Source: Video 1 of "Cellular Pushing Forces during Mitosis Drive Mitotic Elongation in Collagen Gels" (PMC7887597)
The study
The authors embed single human breast cells in 3D type I collagen gels, film them through mitosis, and ask how a cell divides when it is confined by matrix, testing matrix density, prior cell spreading, protease activity and parts of the division machinery.

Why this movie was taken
It is part of the basic description of untreated division. An MDA-MB-231 breast cancer cell was synchronised with thymidine and STLC, released, and put in the gel shortly before imaging, so it had not spread; the gel is most likely the low density one (1 mg/mL). Left: confocal image with GFP-alpha-tubulin (green, microtubules), RFP-histone (red, chromosomes) and reflectance of collagen fibres (white; cells can also appear white). Right: map of matrix displacement calculated by tracking the fibres, with colour for amount (no colour key shown) and black arrows for displacement vectors; it is black in the first frame. Values inside the cell body are filled in from the surroundings. Scale bar 10 µm; time interval not given.

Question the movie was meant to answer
Does the collagen around a cell move while the cell divides, and if so where, when and in what direction relative to the division axis?

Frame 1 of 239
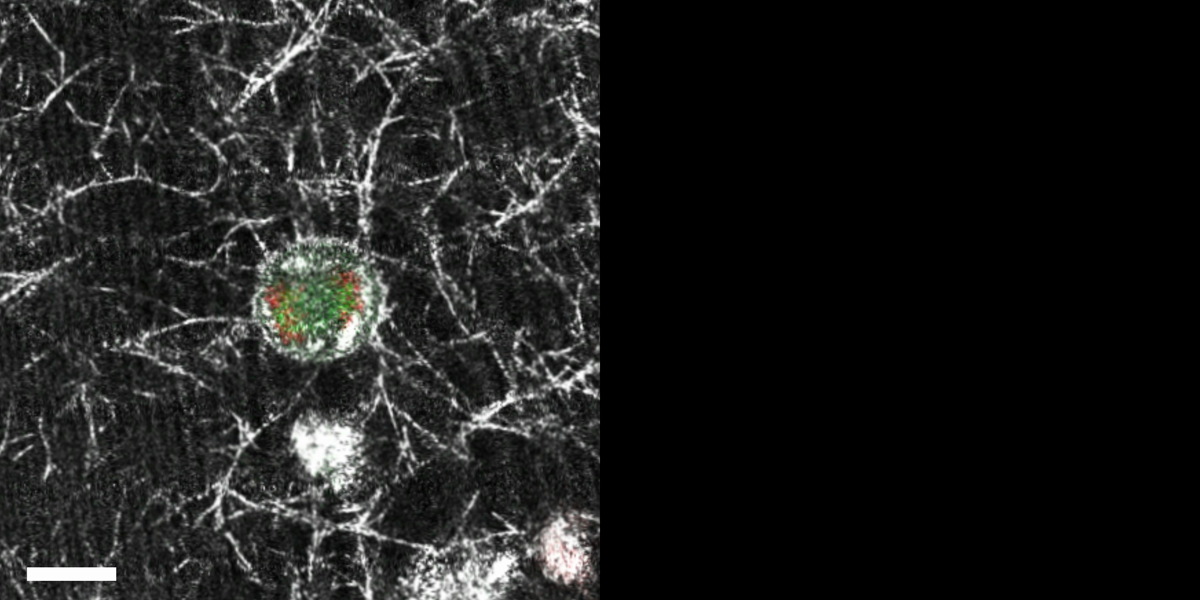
A breast cancer cell is in mitosis inside a network of collagen I fibres. Its GFP-tubulin microtubules position and separate the RFP-histone chromosomes, while the unlabelled actomyosin cortex keeps the cell round and normally later builds the cleavage furrow. Known work shows that dividing cells elongate along the spindle axis as the ring constricts the equator. In a gel, this could push fibres away at the poles and, if fibres are attached, draw them inward at the furrow. The experiment uses the fibres as force reporters, although displacement alone is not force.

The cell is still a sphere about 14 µm across, with no furrow or protrusions, as expected for a mitotic cell that has not spread. Its histone signal lies in two main groups on opposite sides of a central microtubule mass. This fits early anaphase, but a ring of chromosomes around a monopolar aster, left over from the STLC block of kinesin Eg5, could look similar in one optical section. Later frames should decide.

Several fibres reach the cell surface and run outward, so matrix is close enough to be moved, but contact does not prove adhesion. The displacement map is empty, probably because this frame is the reference, so it says nothing yet about existing tension.

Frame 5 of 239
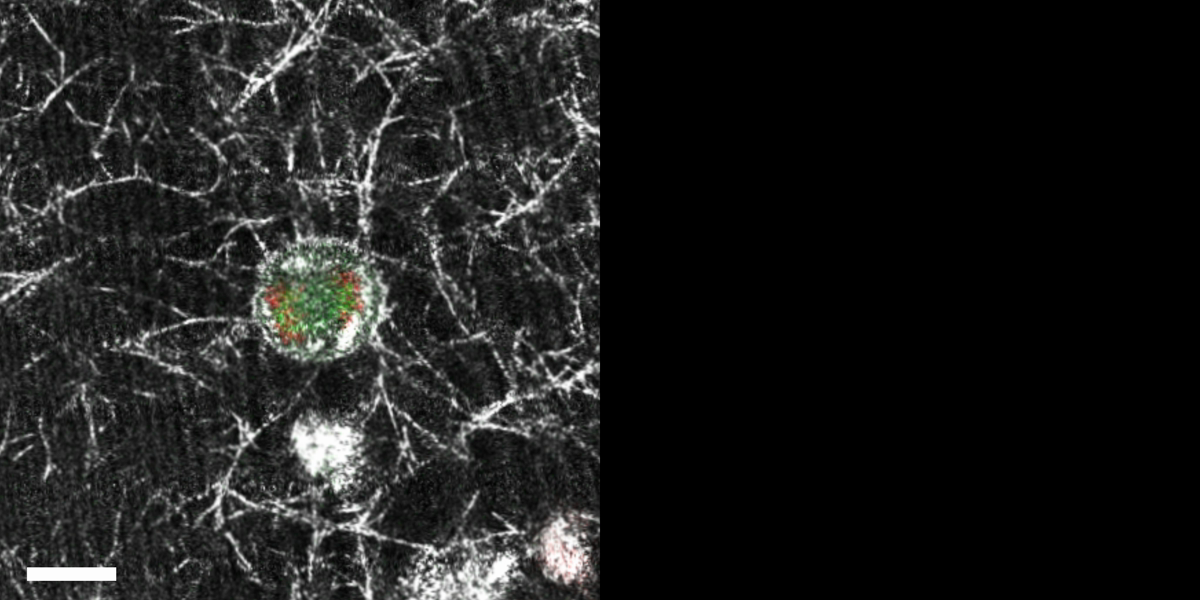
The cell shows no progress through mitosis over this interval. It is still round and unfurrowed, its two histone groups lie on either side of the same microtubule mass, and the fibres touching its surface have not moved. Even the fine speckle looks unchanged, so these frames probably repeat a single time point, and the stillness cannot be read as a pause in division or as a matrix resisting the cell.

The empty displacement map fits this, since the fibres are still in their reference positions. Early anaphase and a leftover monopolar spindle therefore remain equally open. Chromosome groups moving further apart, with the cell lengthening along the same line, would support anaphase, whereas chromosomes gathering into a single plate would mean that the spindle was still recovering from the Eg5 block.

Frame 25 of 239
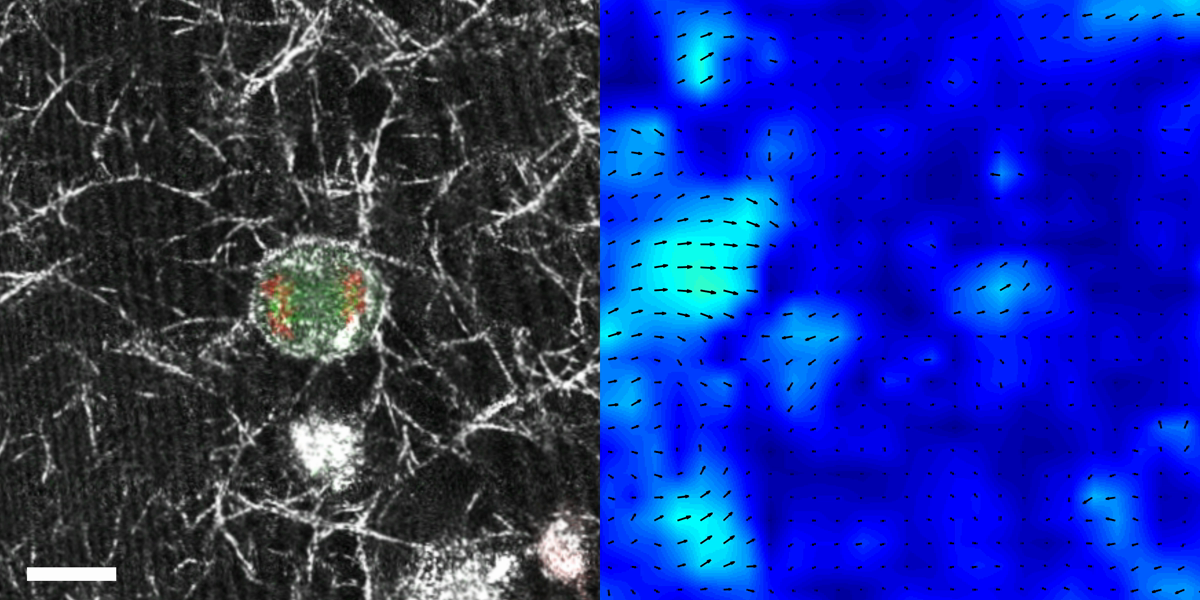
The cell is in anaphase: its sister chromosomes now form two roughly parallel plates facing each other across the microtubule mass, and the gap between them has widened slightly to about 8–9 µm. This makes a monopolar spindle left by the Eg5 block unlikely. Separase has presumably cut cohesin, with microtubule shortening at kinetochores and midzone sliding drawing the sets apart. The cortex remains nearly round and unfurrowed, so chromosome separation is preceding any visible cleavage.

The matrix does not yet show a clear division pattern. The largest mapped displacement lies beyond one pole and points toward the cell, the opposite of polar pushing, while smaller patches at the other pole and beside the first point outward. Inward pulling by attached fibres is possible, but this strong patch covers a fibre-poor area, similar arrows occur far from the cell, and some nearby fibres have faded. Gel drift, focus change or tracking error therefore explains it at least as well.

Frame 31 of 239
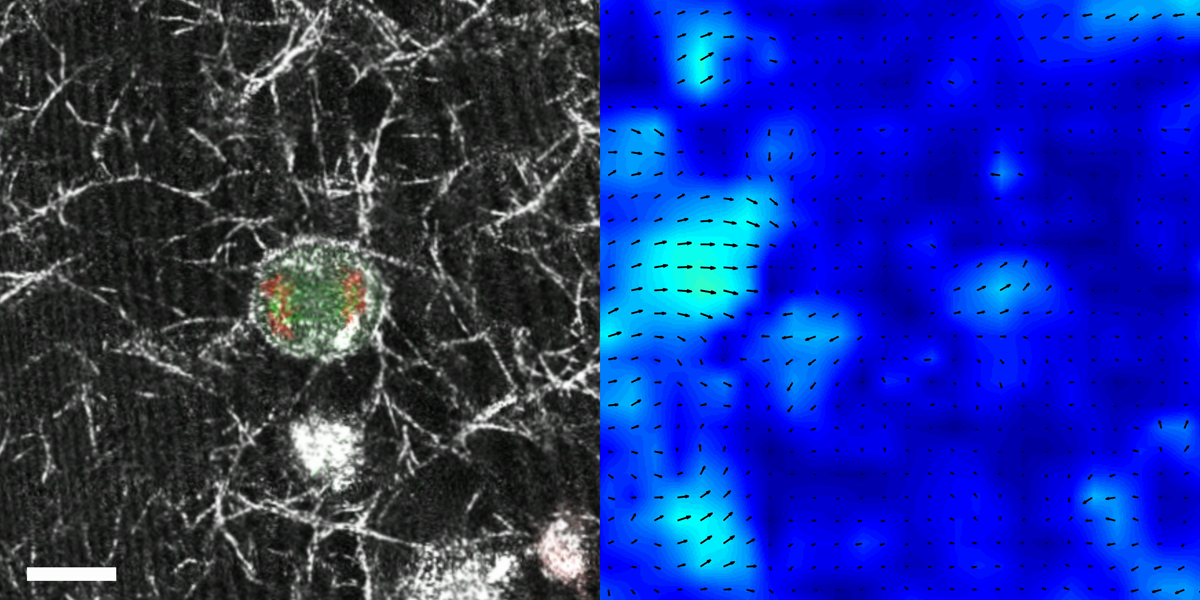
The cell has not visibly advanced through anaphase. Its two histone-labelled chromosome plates stay the same distance apart across the tubulin-rich midzone, and the cortex is still round, with no furrow. The fibres and every displacement patch are also unchanged, and even the fine speckle repeats, so this is almost certainly one recorded time point held over several frames, as at the start of the movie. The stillness therefore does not show a stalled spindle, a delayed contractile ring or a matrix holding the cell back.

For the same reason, the strong inward-pointing patch beyond one pole has not been shown to persist. It is still a single measurement, and cell pulling and drift or tracking error remain equally open. If the cell is responsible, displacement at the next time point should change along with pole-to-pole lengthening or furrowing, and be strongest in fibres near its surface.

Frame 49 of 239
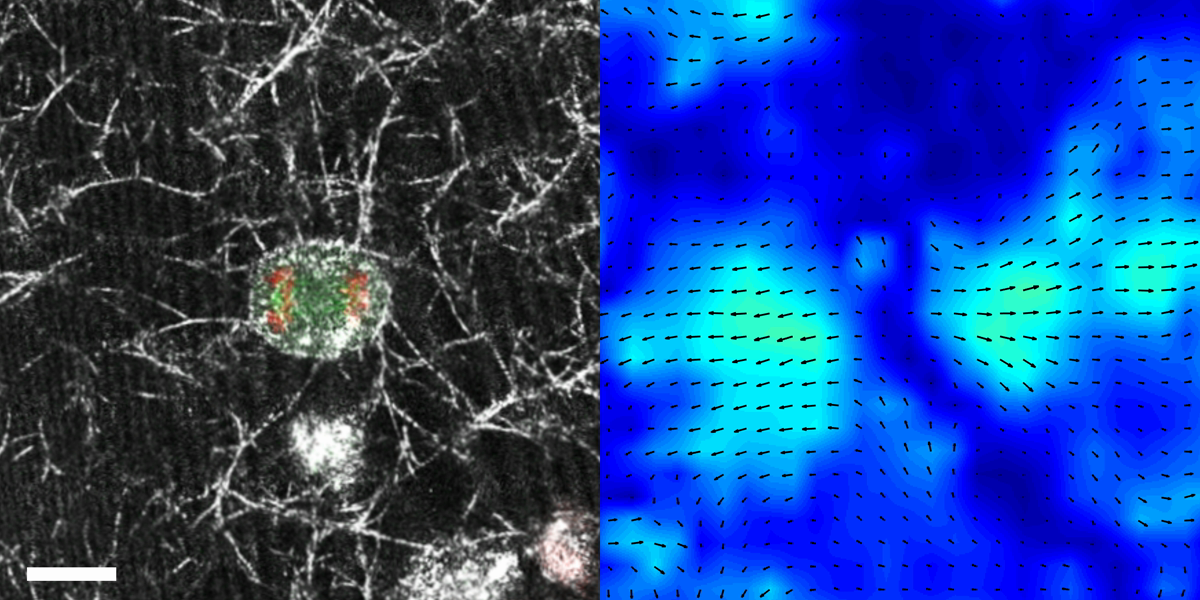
The cell has begun to elongate in anaphase and is probably pushing collagen away at both poles. It has lengthened along the spindle axis by a little under 1 µm, from about 14.5 to 15.3 µm, and narrowed slightly across the equator, without a clear furrow. The chromosome plates remain about 8.5–9 µm apart, so this step is mainly a change of cell shape. Probably RhoA-driven actomyosin is starting to tighten the equator while the polar cortex is softer, so that cytoplasmic pressure carries the poles outward; spindle elongation may also contribute.

The matrix now moves away from the cell in two broad lobes, one beyond each pole, by only about 0.2 µm, with little motion between them. Opposite directions on the two sides rule out uniform gel drift as the sole cause, although distant patches still carry some background. The earlier inward patch has reversed, which weakens sustained pulling as its explanation. Any inward movement at the equator is about 0.1 µm and limited to the side of the bright neighbouring object, so pulling by the ring remains unshown.

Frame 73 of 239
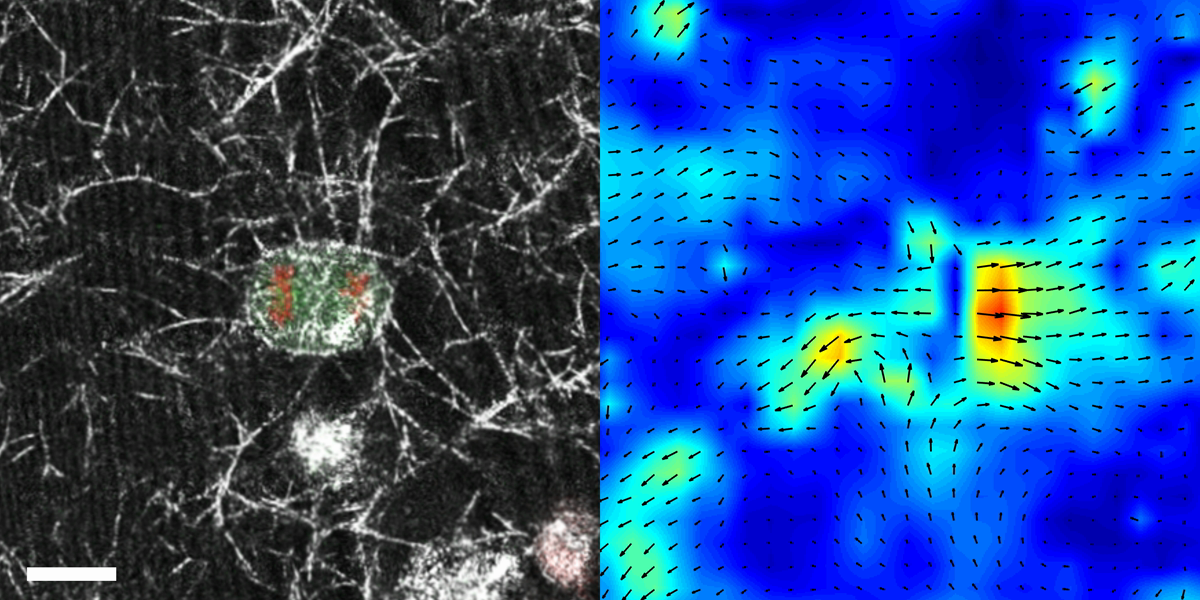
The cell is now deforming its matrix in two directions, pushing collagen outward at the poles and, for the first time on both sides, drawing it inward at the equator. It has become slightly longer and flatter (about 16 by 12 µm) with no distinct furrow, while the chromosome plates remain about 8.5 µm apart in this plane. Cortical contraction, probably by an assembling actomyosin ring, is therefore a likely driver, although spindle elongation is not excluded because the spindle poles are not resolved.

Outward displacement has become stronger and concentrates against one pole and obliquely beside the other, as expected for local pushing. Inflow is still small, about 0.15–0.2 µm next to the cell. On one side it is confined to the cell's edge, whereas on the other it extends several micrometres, carrying the bright neighbouring object and fibres beside it toward the cell. Opposed inward motion is hard to explain by drift; fibres attached to the narrowing cortex could be pulled, or gel could follow the retreating surface without adhesion.

The broad lobe beyond the second pole has faded at a distance, with some arrows there reversed, but fibres right beside that pole are still displaced outward, so its far part was probably background or short-lived motion while the near part was real.

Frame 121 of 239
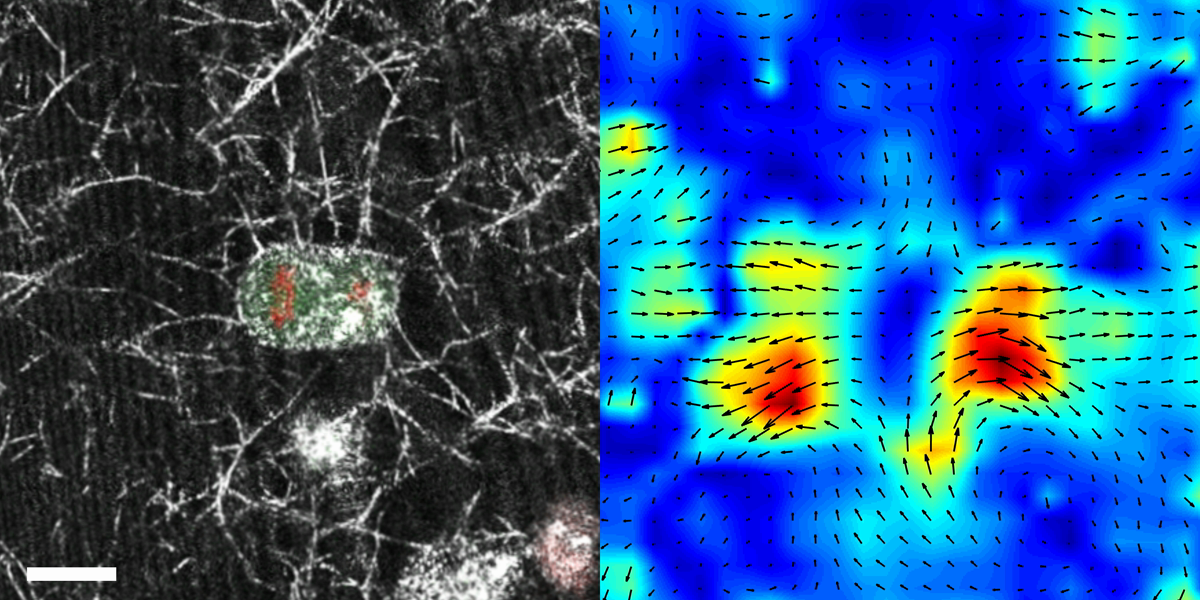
The cell is now pushing collagen outward at both poles while drawing it in toward its equator, a roughly four-way pattern aligned with the division axis. It has lengthened to about 17.5 µm and narrowed to about 11 µm, with flattened sides and at most a faint waist. The chromosome sets remain about 8.5 µm apart in this plane, so the poles are advancing beyond them. Tightening of a broad equatorial actomyosin band, displacing cytoplasm poleward, could drive this, though myosin is unlabelled. One histone set has dimmed to about half while the other has not, so it is leaving the focal plane, and some separation in depth would be missed.

Displacement strengthened first at one pole, then at the other as the cell lengthened, and distant patches came and went meanwhile, which favours a cellular source. Collagen has moved about 0.9 µm at the second pole and 0.3–0.4 µm at the first. A long fibre ending on the second pole now arches more than before, as if squeezed between the advancing cell and its far anchorage. Equatorial inflow is weaker, about 0.25 µm on each side; the bright neighbour moves bodily toward the cell with it. Farther beyond one pole, arrows still oppose the push, so its reach there is uncertain.

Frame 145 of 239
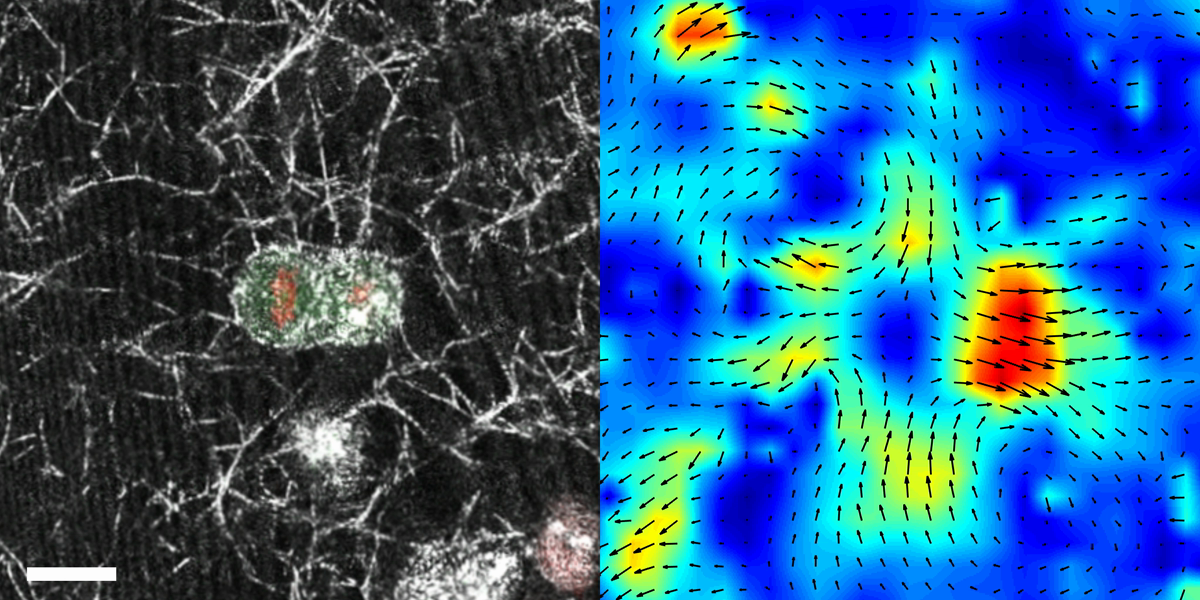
The cell is starting cytokinesis, and its push at the poles is now buckling collagen fibres while its pull at the equator grows. A shallow furrow marks the cortex between the two chromosome sets, with a waist of about 9 µm between lobes of 11 µm, and the cell has lengthened to about 18.5 µm. The sets remain about 8.5 µm apart in this plane, so the broad equatorial contraction is probably focusing into a narrower actomyosin ring.

A long fibre ending on one pole, smoothly arched before, now has a sharp kink a few micrometres from the cell, and a fibre at the opposite pole's shoulder has bent from nearly straight into a clear bow. Both are compressed between the advancing surface and anchored network. Mapped outward displacement has weakened and split at the kinked-fibre pole although that pole is still advancing, so buckling, which absorbs the push locally and spoils fibre tracking, is a better explanation than relaxation.

Collagen has also moved inward about 0.4 µm on both sides of the equator, in two opposed streams reaching roughly 10 µm into the gel, one along fibres that reach the cell. In theory, fibres that buckle under compression favour contractile over expansile stress (PMC10131159), which could help the pull outreach the push. Attached fibres probably transmit it, but gel following the retreating surface remains possible.

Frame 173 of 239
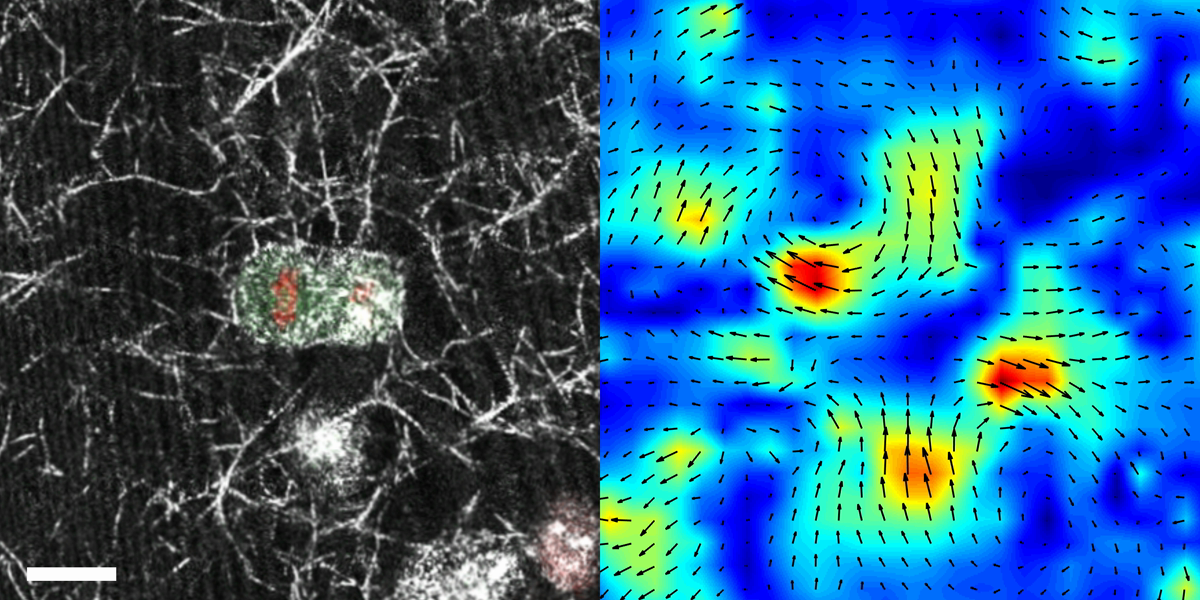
The cell is now holding its furrow and its polar push, with only modest further change. It remains about 19 by 11 µm, with chromosome sets about 8.5 µm apart in this plane, while the waist has narrowed slightly, to about 8 µm. Slow tightening of the actomyosin ring, or tightening outside this optical plane, would fit.

Equatorial inflow has crept up farther from the cell, and the stream overlying fibres that reach the surface now extends about 14 µm into the gel, although displacement right beside the cell has barely changed. The bright neighbour has moved bodily toward the cell by about 0.4 µm, more than the fibres on either side of it, so the size of the inflow there may be exaggerated even if its direction is right.

The mapped polar push now sits at one shoulder of each pole, diagonally opposite each other. The fibres that can still be followed have not returned: the bowed fibre at one shoulder is bent at least as much as before, and the one at the other pole is still kinked. Buckled fibres and uneven contact with the surface are therefore a better explanation for the patchy map than loss of pushing or rotation of the cell.

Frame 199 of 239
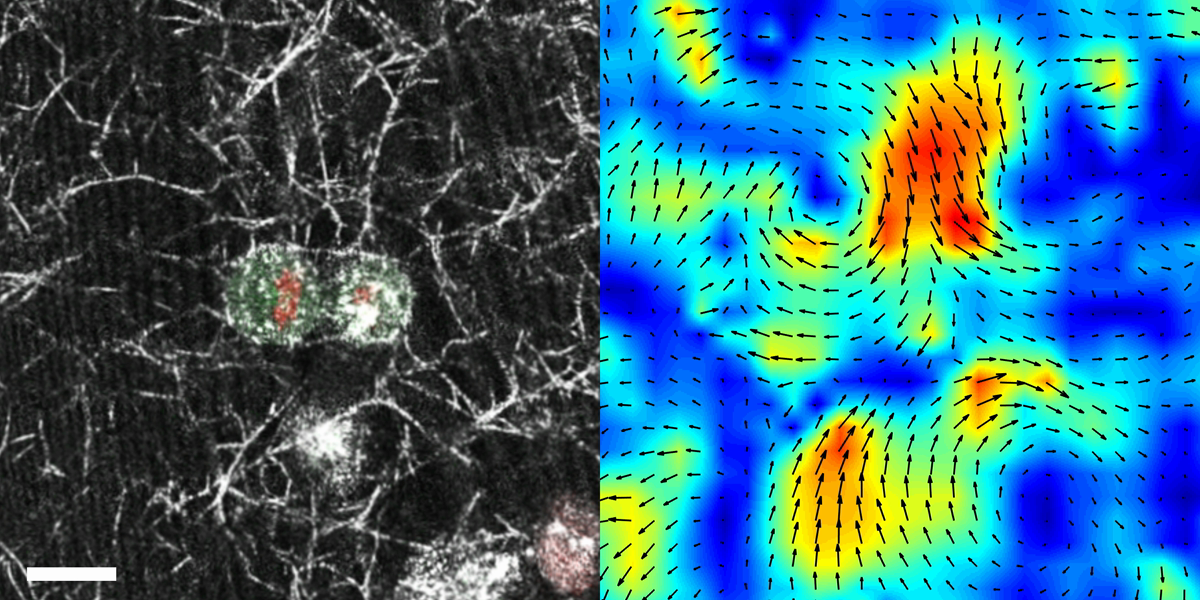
The cell is now cleaving: within one recorded time step its shallow waist became a furrow notched from both sides, leaving a neck of about 3 µm between two rounded daughter lobes. The actomyosin ring is presumably constricting and forcing cytoplasm poleward, since the cell has lengthened to about 21 µm while its chromosome sets stay about 8.5 µm apart in this plane, one of them now lying clearly toward the furrow side of its lobe.

Equatorial inflow jumps with the furrow and has become the dominant matrix motion. On one side collagen moves inward another 0.2 µm, reaching about 0.6 µm in all and about 20 µm into the gel along fibres that contact the cell; on the other, the neighbour and the fibres beside it move inward by 0.1–0.2 µm more. This timing and reach favour tension carried through connected fibres, although adhesion is untested. Thin reflective lines, perhaps collagen or cell surface, span the mouths of the notch, so matrix may not follow the furrow to its base. Near the cell the first stream fans toward both daughters, perhaps where inward pull meets lobe rounding.

Outward displacement has eased slightly on the axis beyond one pole but not at its shoulder, although both poles advanced by about 1 µm. The fibres that meet them stay bent or kinked, so buckling probably absorbs much of this last push.

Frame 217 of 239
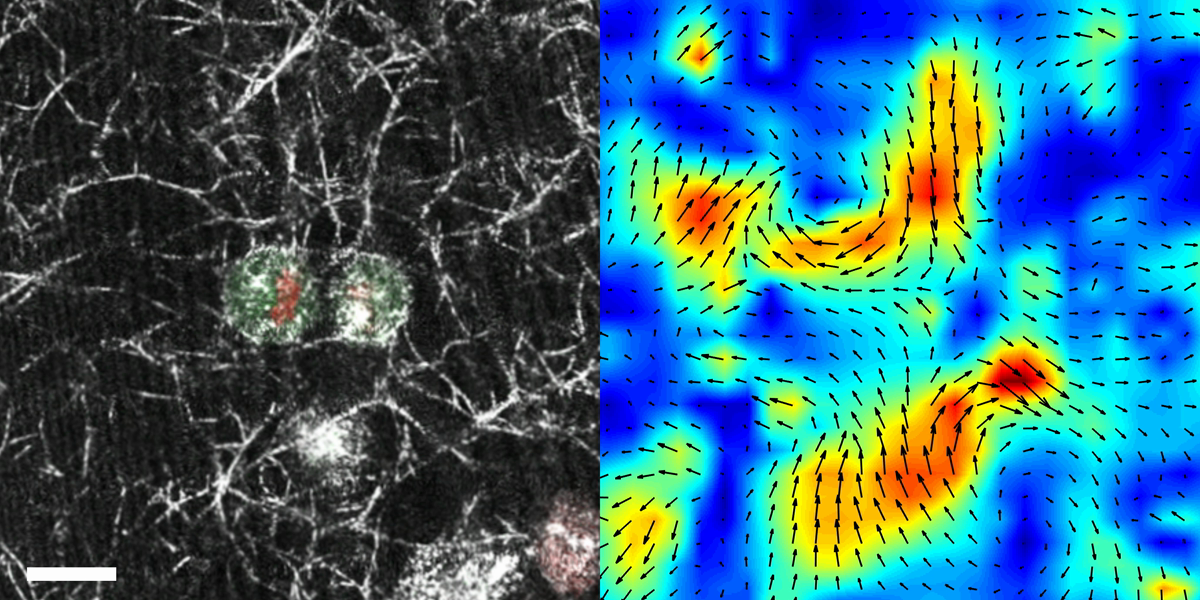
The cell has cleaved across this optical plane, and the collagen drawn toward its equator has begun to spring back. The furrow has cut through the waist, leaving two rounded daughters separated by a dark gap. The actomyosin ring has probably closed down to a thin intercellular bridge, but no tubulin-rich midbody is resolved and the plane may miss the bridge, so neither complete closure nor abscission can be claimed. Overall length stays near 21 µm and the chromosome sets lie about 8 µm apart, no farther than before, so this step partitioned the cell without further elongation.

Collagen is still displaced inward on both sides, but less than one time step earlier. Fibres on one side have moved back out by about 0.1 µm of their 0.6 µm, and those opposite by up to about 0.1 µm, in opposite directions, which gel drift cannot explain. Pull on the matrix has probably eased as the ring finishes, although most of the strain remains.

Both mapped streams bend outward along a daughter's shoulder, and displacement is now strongest beside one of them, pointing obliquely away from the cell rather than along the axis. The bowed fibre there has straightened partly, so compression at that pole may be relaxing too. Daughter rounding could deflect fibres at the shoulders, while the strong oblique patch beyond the other pole is not simple pushing.

